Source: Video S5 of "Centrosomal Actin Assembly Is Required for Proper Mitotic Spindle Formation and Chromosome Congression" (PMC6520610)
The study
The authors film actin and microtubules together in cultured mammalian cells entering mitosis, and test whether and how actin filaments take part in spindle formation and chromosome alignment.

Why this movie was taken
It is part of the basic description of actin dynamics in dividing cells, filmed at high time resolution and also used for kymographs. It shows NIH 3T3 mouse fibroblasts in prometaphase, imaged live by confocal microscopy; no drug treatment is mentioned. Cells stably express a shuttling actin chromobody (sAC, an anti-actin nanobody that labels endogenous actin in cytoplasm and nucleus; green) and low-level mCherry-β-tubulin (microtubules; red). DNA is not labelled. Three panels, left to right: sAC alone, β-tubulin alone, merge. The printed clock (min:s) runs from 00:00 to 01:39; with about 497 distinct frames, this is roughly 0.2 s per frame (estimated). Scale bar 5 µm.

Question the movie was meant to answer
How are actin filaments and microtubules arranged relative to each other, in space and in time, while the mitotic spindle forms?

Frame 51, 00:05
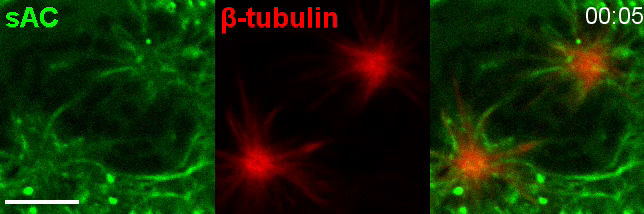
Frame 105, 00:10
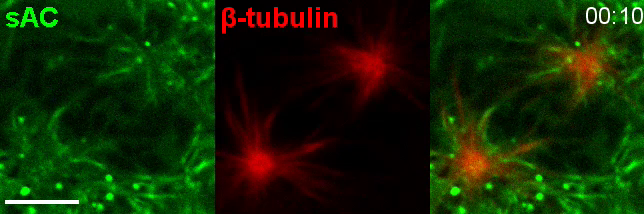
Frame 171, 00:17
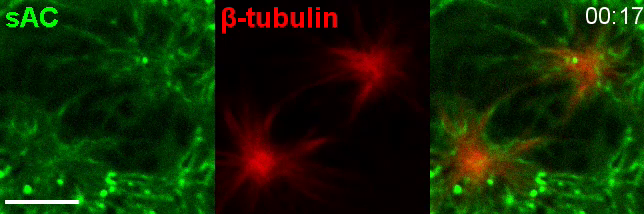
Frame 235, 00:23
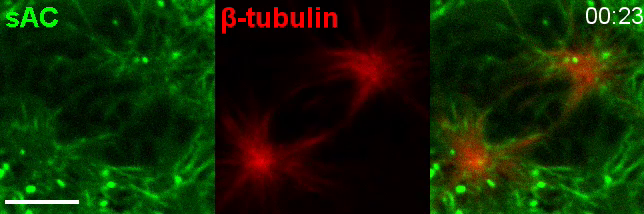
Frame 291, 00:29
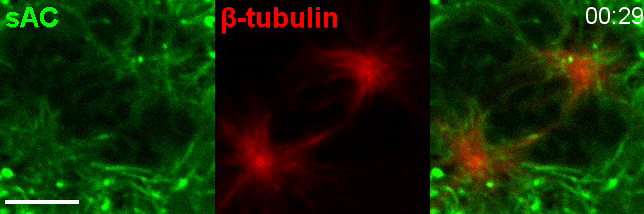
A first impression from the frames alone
Actin strands mostly lose their aster-facing end first, while the outer part survives. Collecting the separate loss events shows a shared polarity. The thick edge cable kept its outermost segment (about 00:06-00:10). The paired edge strands lost their inner tips (00:19-00:23). The main-link strand lost its pole-side part and kept an outer segment (00:25-00:29). The filament running to the isolated punctum lost its aster-side base (01:04-01:11). The inward-flank strand lost its lower-aster end (01:20-01:22). The exceptions are a break in the middle at 00:12 and a basal loss in an edge cable at about 00:40. Inference: the zone around the centrosome may favour severing or depolymerization, or the filaments may share a polarity with pointed ends toward the pole, so that treadmilling and cofilin-type disassembly clear that end first. The notes described these events one by one and concluded that no single pattern held.

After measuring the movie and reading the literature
No consistent end-first loss of actin strands
In one dividing mouse cell, actin strands around the spindle showed no reliable preference for fading first at the end facing the pole; three of the five strands that suggested such a rule did clear near the pole first, but their outer part brightened at the same time.

In a prometaphase fibroblast, actin strands radiate from the spindle poles and line the former nuclear edge. The first reader proposed that these strands mostly lose the pole-facing end first, hinting at a severing zone around the centrosome or shared filament polarity. The limits come first: this is one cell in one focal plane, so sliding, growth and focal tilt cannot be separated, and no filament polarity or cofilin test exists in the paper.

Of the five listed events, three are inner-first (link, punctum and flank strands), one fades mainly in its middle (edge cable, 83 to 39) and one, as best I can match it, fades at its outer end (paired strands, 64 to 28 and 75 to 15). In the three that fit, the outer third brightens while the inner third dims (14 to 43, 13 to 57, 22 to 39), so the outer part is not simply a surviving remnant. In the punctum strand the inner edge and brightest point move outward at 0.23-0.25 um/s.

To avoid choosing by eye, I tracked radial strands automatically and scored which end retreated first. Bright synthetic strands were separated well: inner-first 43:4 and 36:4, outer-first 10:29 and 8:31, at the middle and strict thresholds. Dim ones were not, and the loose threshold failed its control. Real losses, inner-first to outer-first, were 42:44 of 90 at the middle threshold and 24:11 of 42 at the strict one (p=0.04 uncorrected). The strict excess speaks for the reader, but it lies at the periphery, 14:4; elsewhere it is 10:7, or 8:7 without the two tracks that seeded the idea. The peripheral excess is 11:11 at the middle threshold. Within 40 px (2.7 um) of a pole, where a severing zone should act most, the splits are 6:5 and 17:19.

My own first thought, outward sliding, also fails as a rule: the outer end advanced in only 3 of 24 strict inner-first losses.

Video S4, the only other movie opened that is fast enough, gave one strand of each order; S2, S3 and S6 are too slow.

The source paper uses this movie for Figure 2E, actin before microtubules, and does not discuss strand loss. The nearest opened papers, PMC6545563, PMC6634967 and PMC11076292, do not report end order in the passages read.

A shared loss polarity is therefore not established for spindle-region strands. A moderate bias, especially in bright peripheral bundles or in dim strands, is not excluded.

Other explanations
1. Pole-proximal severing or pointed-end disassembly (first reader). For: 24:11 in the strict set; 3 of 5 listed events. Against: within 40 px of a pole, where it should be strongest, the strict split is 6:5 and the middle 17:19; the excess lies in peripheral strands (14:4 against 10:7). Mechanism untested. About 8%.

2. Outward sliding or treadmilling. For: in the punctum strand the inner edge and peak move outward at 0.23-0.25 um/s; outer thirds brighten in 3 of 5 events. Against: among strict-set inner-first losses the outer end advanced by 1 px or more in only 3 of 24, and by 2 px or more in 1 of 24; at the middle threshold 6 of 42 and 2 of 42. Gains show no consistent outward preference. In the tracked punctum strand the outer end did not advance (inner 10 px, outer 0 px). So not a rule; about 30% for the punctum strand alone.

3. Focal-plane sweep or tilt. For: strands straighten and move sideways within seconds, single plane. Against: no direct evidence; untestable here. About 40% for the three matching events.

4. A real inner-first bias limited to peripheral, bright actin bundles. For: 14:4, p=0.03. Against: post hoc split, 11:11 at the middle threshold. About 12%.

5. Codec refresh or contrast artefact. For: 3 s refresh. Against: losses last several seconds and cross refreshes. About 5% as main cause.

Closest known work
Nearest opened: PMC6520610, the source paper: same strands and same movie; it reports assembly, branching and order relative to microtubules, but no end-specific loss.

PMC6545563 (selected passages opened): centrosomal Arp2/3-dependent actin through mitosis; no end-specific loss of strands in those passages.

PMC6634967 (selected passages opened): actomyosin network on nuclear envelope remnants shrinks after envelope breakdown in human cells. A possible identity for the edge cables (inferred); end order not reported in the passages read.

PMC11076292 (selected passages opened): actin comet tails on metaphase mitochondria; a possible parallel for the punctum with a strand, without an organelle marker here.

Not opened, search openings only: PMC6876575 and PMC6876572 (CAP with cofilin speeds pointed-end depolymerization in vitro); PMC6417862 (ADF/cofilin networks treadmill and fragment at the trailing edge).

Left as new: nothing established. No paper in the searches reports pole-end-first loss of mitotic actin strands, but the pattern itself is not established here either.

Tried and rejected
Radial cross-correlation: positive control failed, not used. Loose-threshold scoring: its outer-first control failed (19:17), so 62:78 and the near-pole 20:34 are not used as evidence. Dim-strand scoring: no power at any threshold. Outward sliding as a general account: outer ends advanced in only 3 of 24 strict inner-first losses. Intensity thirds of the paired strands may be contaminated by a punctum. First control script printed nothing and was rerun. Drift, bleaching and saturation rejected; codec refresh found but too brief to explain the losses.

